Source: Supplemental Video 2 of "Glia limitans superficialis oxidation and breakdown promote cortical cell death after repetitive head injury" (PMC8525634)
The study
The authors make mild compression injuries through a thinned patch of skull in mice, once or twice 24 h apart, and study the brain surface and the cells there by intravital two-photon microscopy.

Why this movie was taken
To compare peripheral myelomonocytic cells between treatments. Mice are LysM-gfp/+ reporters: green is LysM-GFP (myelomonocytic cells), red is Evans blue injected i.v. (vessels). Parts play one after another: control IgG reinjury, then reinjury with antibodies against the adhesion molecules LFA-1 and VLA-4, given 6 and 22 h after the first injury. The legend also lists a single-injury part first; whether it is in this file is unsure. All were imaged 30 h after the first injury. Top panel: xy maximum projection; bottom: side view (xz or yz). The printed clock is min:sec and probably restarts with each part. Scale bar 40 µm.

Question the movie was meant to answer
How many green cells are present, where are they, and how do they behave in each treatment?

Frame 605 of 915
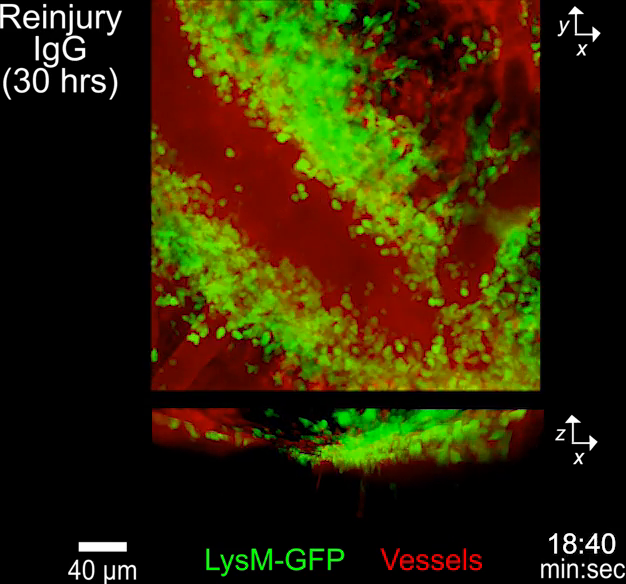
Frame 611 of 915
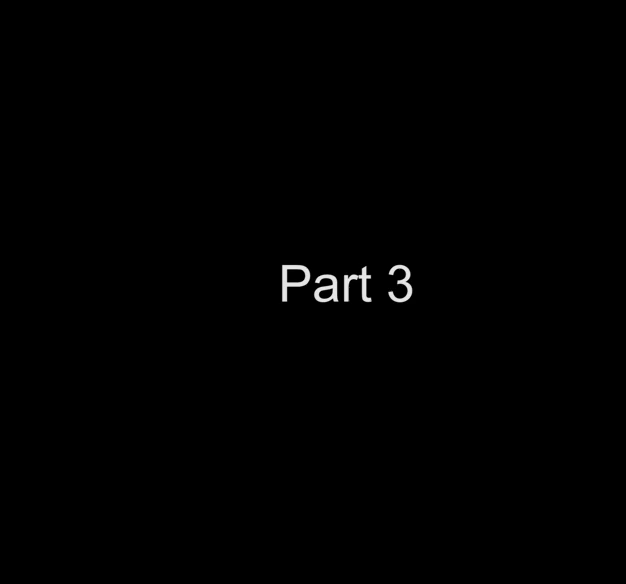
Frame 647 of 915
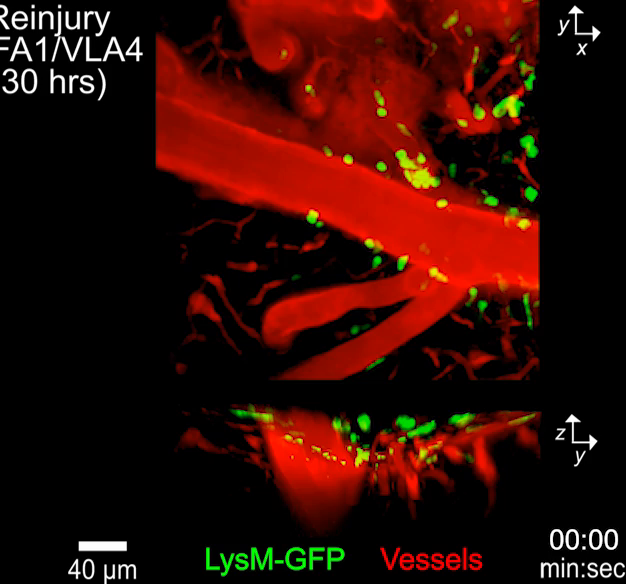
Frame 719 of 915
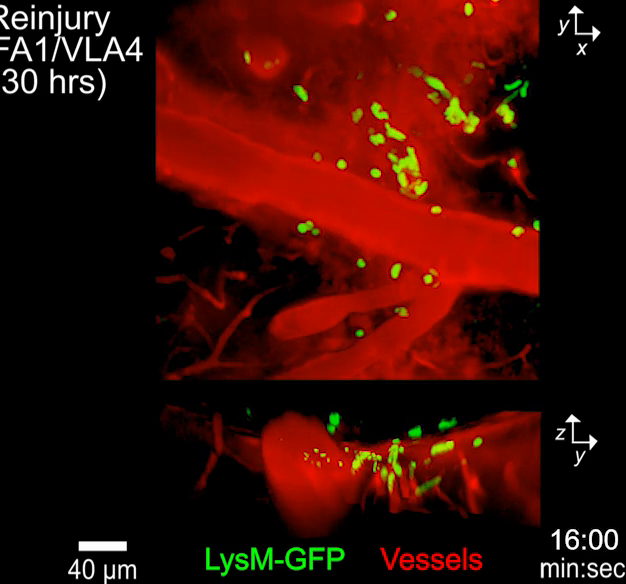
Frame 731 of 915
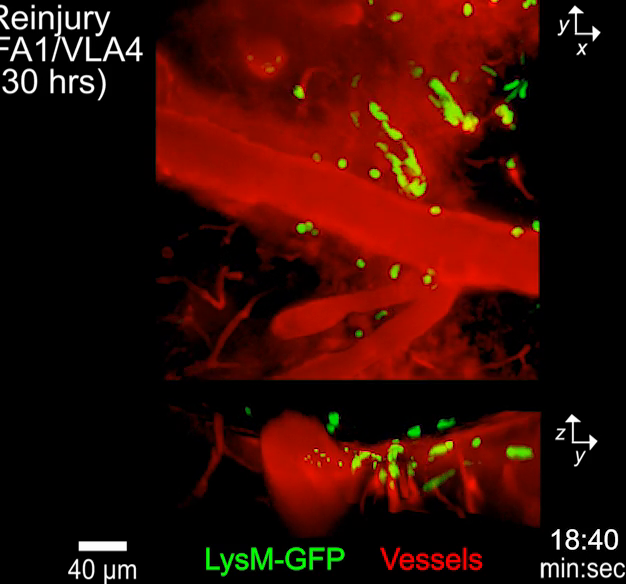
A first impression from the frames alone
Two focal Evans blue swellings brighten on small vessels, one with a GFP cell in it, then spread and fade within minutes. Seen: a rounded swelling holds one LysM-GFP cell from about 02:40 to 05:20, and a larger crescent-shaped pool brightens nearby. By 06:40 to 08:00 both are wider and dimmer, and the GFP cell is gone. Established: Evans blue binds albumin and marks plasma leakage. Inference: brightening followed by spreading and dimming is what a brief burst of focal leakage would look like, and the cell could be plugging, opening or responding to the leak. It happens in a sparse infiltrate, so leakage may not need dense recruitment. A local tilt or depth change is the main rival, because nearby small vessels change over the same minutes.

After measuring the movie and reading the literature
Sudden dye pools form at re-injured brain capillaries
In two of five fields of mouse brain filmed after a second injury, compact pools of blood dye grew beside small vessels within minutes, most likely focal leaks; only one field shows them fading again, and nothing shows that a nearby white blood cell causes them.

Leakage cannot be proven here: there are no raw stacks, endothelial label or second tracer. What can be shown is narrower. In 2 of 5 reinjury fields, compact dye pools grow on small vessels during imaging, at 3 sites.

In the LFA-1/VLA-4 blockade field, a bulb already present at time zero brightens over 160 s, and a crescent about 50 µm wide is absent at 160 s and plain at 240 s. The two merge into a haze and fade over about ten minutes. The first reader described this correctly.

Much speaks against taking the onset at face value. The field drifts in depth for the first five steps (vessel correlation outside the pools 0.67-0.87), and other tissue patches brighten too, one at the same 240 s. At the crescent's own onset step the surrounding vessels changed comparatively little (0.87), but the next step is 0.74. The fade is cleaner: from 400 s the vessels are stable (0.90-0.96) and lose 19-36% outside the pools, while the crescent loses 84% and the filtered zone 69%. Two vessel points within the pools lose 55-66%.

An independent field, re-injured without antibody, repeats the growth. A bulb at one capillary end expands from 122 to 849 px in nine minutes beside a capillary tree that hardly moves (0.91-0.95). It does not repeat the fade: the ball loses only 14%, close to the vessels' 5-10%, and stays sharp-edged. It may be a bounded pool or even a sac-like dilation. So focal leakage is the best account at about 75%, and a brief burst is less secure, about 55%. One naive field shows no such pool, but the first detector also nearly missed the ball, and the second flags many unrelated patches, so neither gives a rate. Laser injury of fragile vessels remains possible.

The immune-cell idea is untested and weak. One of three sites has a visible LysM-GFP cell, for three time points, after brightening had begun; the crescent has none, and the repeat's reporter cannot show such cells. The swollen leg dims as the cell disappears, a single coincidence. That leakage occurs in one sparse field says nothing firm about dependence on recruitment.

I opened Figures 2, 3 and 4 and read the supplement text; none reports focal vessel leaks, although Figure 3A seems to show this field before the crescent. The nearest work opened shows local transient leaks in inflamed muscle and focal capillary leaks in ischaemic cortex. What is left as new is the setting after a second mild injury: a lead for the raw stacks, not a finding about mechanism.

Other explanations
1. Depth drift bringing a static pool or loop through the stack: about 20% for the main field, 5-10% for the repeat. For: items (a)-(c) in the observation details. Against: at swelling 2's onset step the vessels outside the pool changed no more than in other early steps (0.87) while a 50 µm object appeared; after 400 s vessels stay (0.90-0.96) while the pool loses 69-84%. Figure 3A, apparently the same field rotated near time 0, shows the bulb and no crescent, but its projected slab cannot be verified.
2. Intact vessel dilating or a stalled segment refilling: about 10-15%. For: the leg of swelling 1 thickens from 5-8 to 12-13 px FWHM; the repeat begins from a bulb, stays sharp-edged and hardly fades, as an aneurysm-like or bounded sac would. Against: a capillary resolves inside both the main haze and the ball.
3. Laser-induced leak: still leakage, but about 25% as cause. Onset is early in both scans. Only 1 naive field speaks against it.
4. Dye uptake by dying cells: under 5%; pools are 20-50 µm and vessel-centred.
5. Saturation or loops: excluded as cause; saturated pixels at most 0.5%, loops identified.

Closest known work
Nearest, opened: PMC5976979, cremaster venules: local, transient, repeated dextran leakage at fixed points, neutrophils near the site. Same: focal leakage over minutes. Differs: muscle, chemoattractant, venules.
PMC7830159 (opened): focal capillary leakage in ischaemic cortex, preferentially at pericyte somata. Same: cortex, capillaries, two-photon. Differs: induced occlusion.
PMC5131904 (opened): cerebral malaria in LysM-gfp mice; myelomonocytic cells occasionally associated with leakage; anti-LFA-1/VLA-4 used. Differs: infection, driven by CD8 T cells.
PMC7077429 (opened for leakage words only): mild injury, vessel spasm and microthrombosis; no leakage bursts in the passages found.
Abstract only: PMC3292978, PMC4737874, PMC3610295.
Left as new: only the setting, about 6 h after a second mild compression injury, in 2 fields.

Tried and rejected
First event detector (rise then fall): scores naive 0 but also diffuse fields, and marks the ball only weakly, so its naive zero is not relied on. Onset detector: finds swelling 2 and the ball, but flags meningeal texture, vessel edges and drift in other fields (for example 23 patches in single injury LysM, 19 in vehicle, 16 in single injury CX3CR1), so no rate is given and those patches were not each inspected. Fade in the repeat: tested, not larger enough than vessel dimming to count. Side-view depth tracking: apparently a different slab, no local depth. Dye conservation and diffusion constant: not testable from clipped 8-bit projections. GFP cell as cause: not supported.

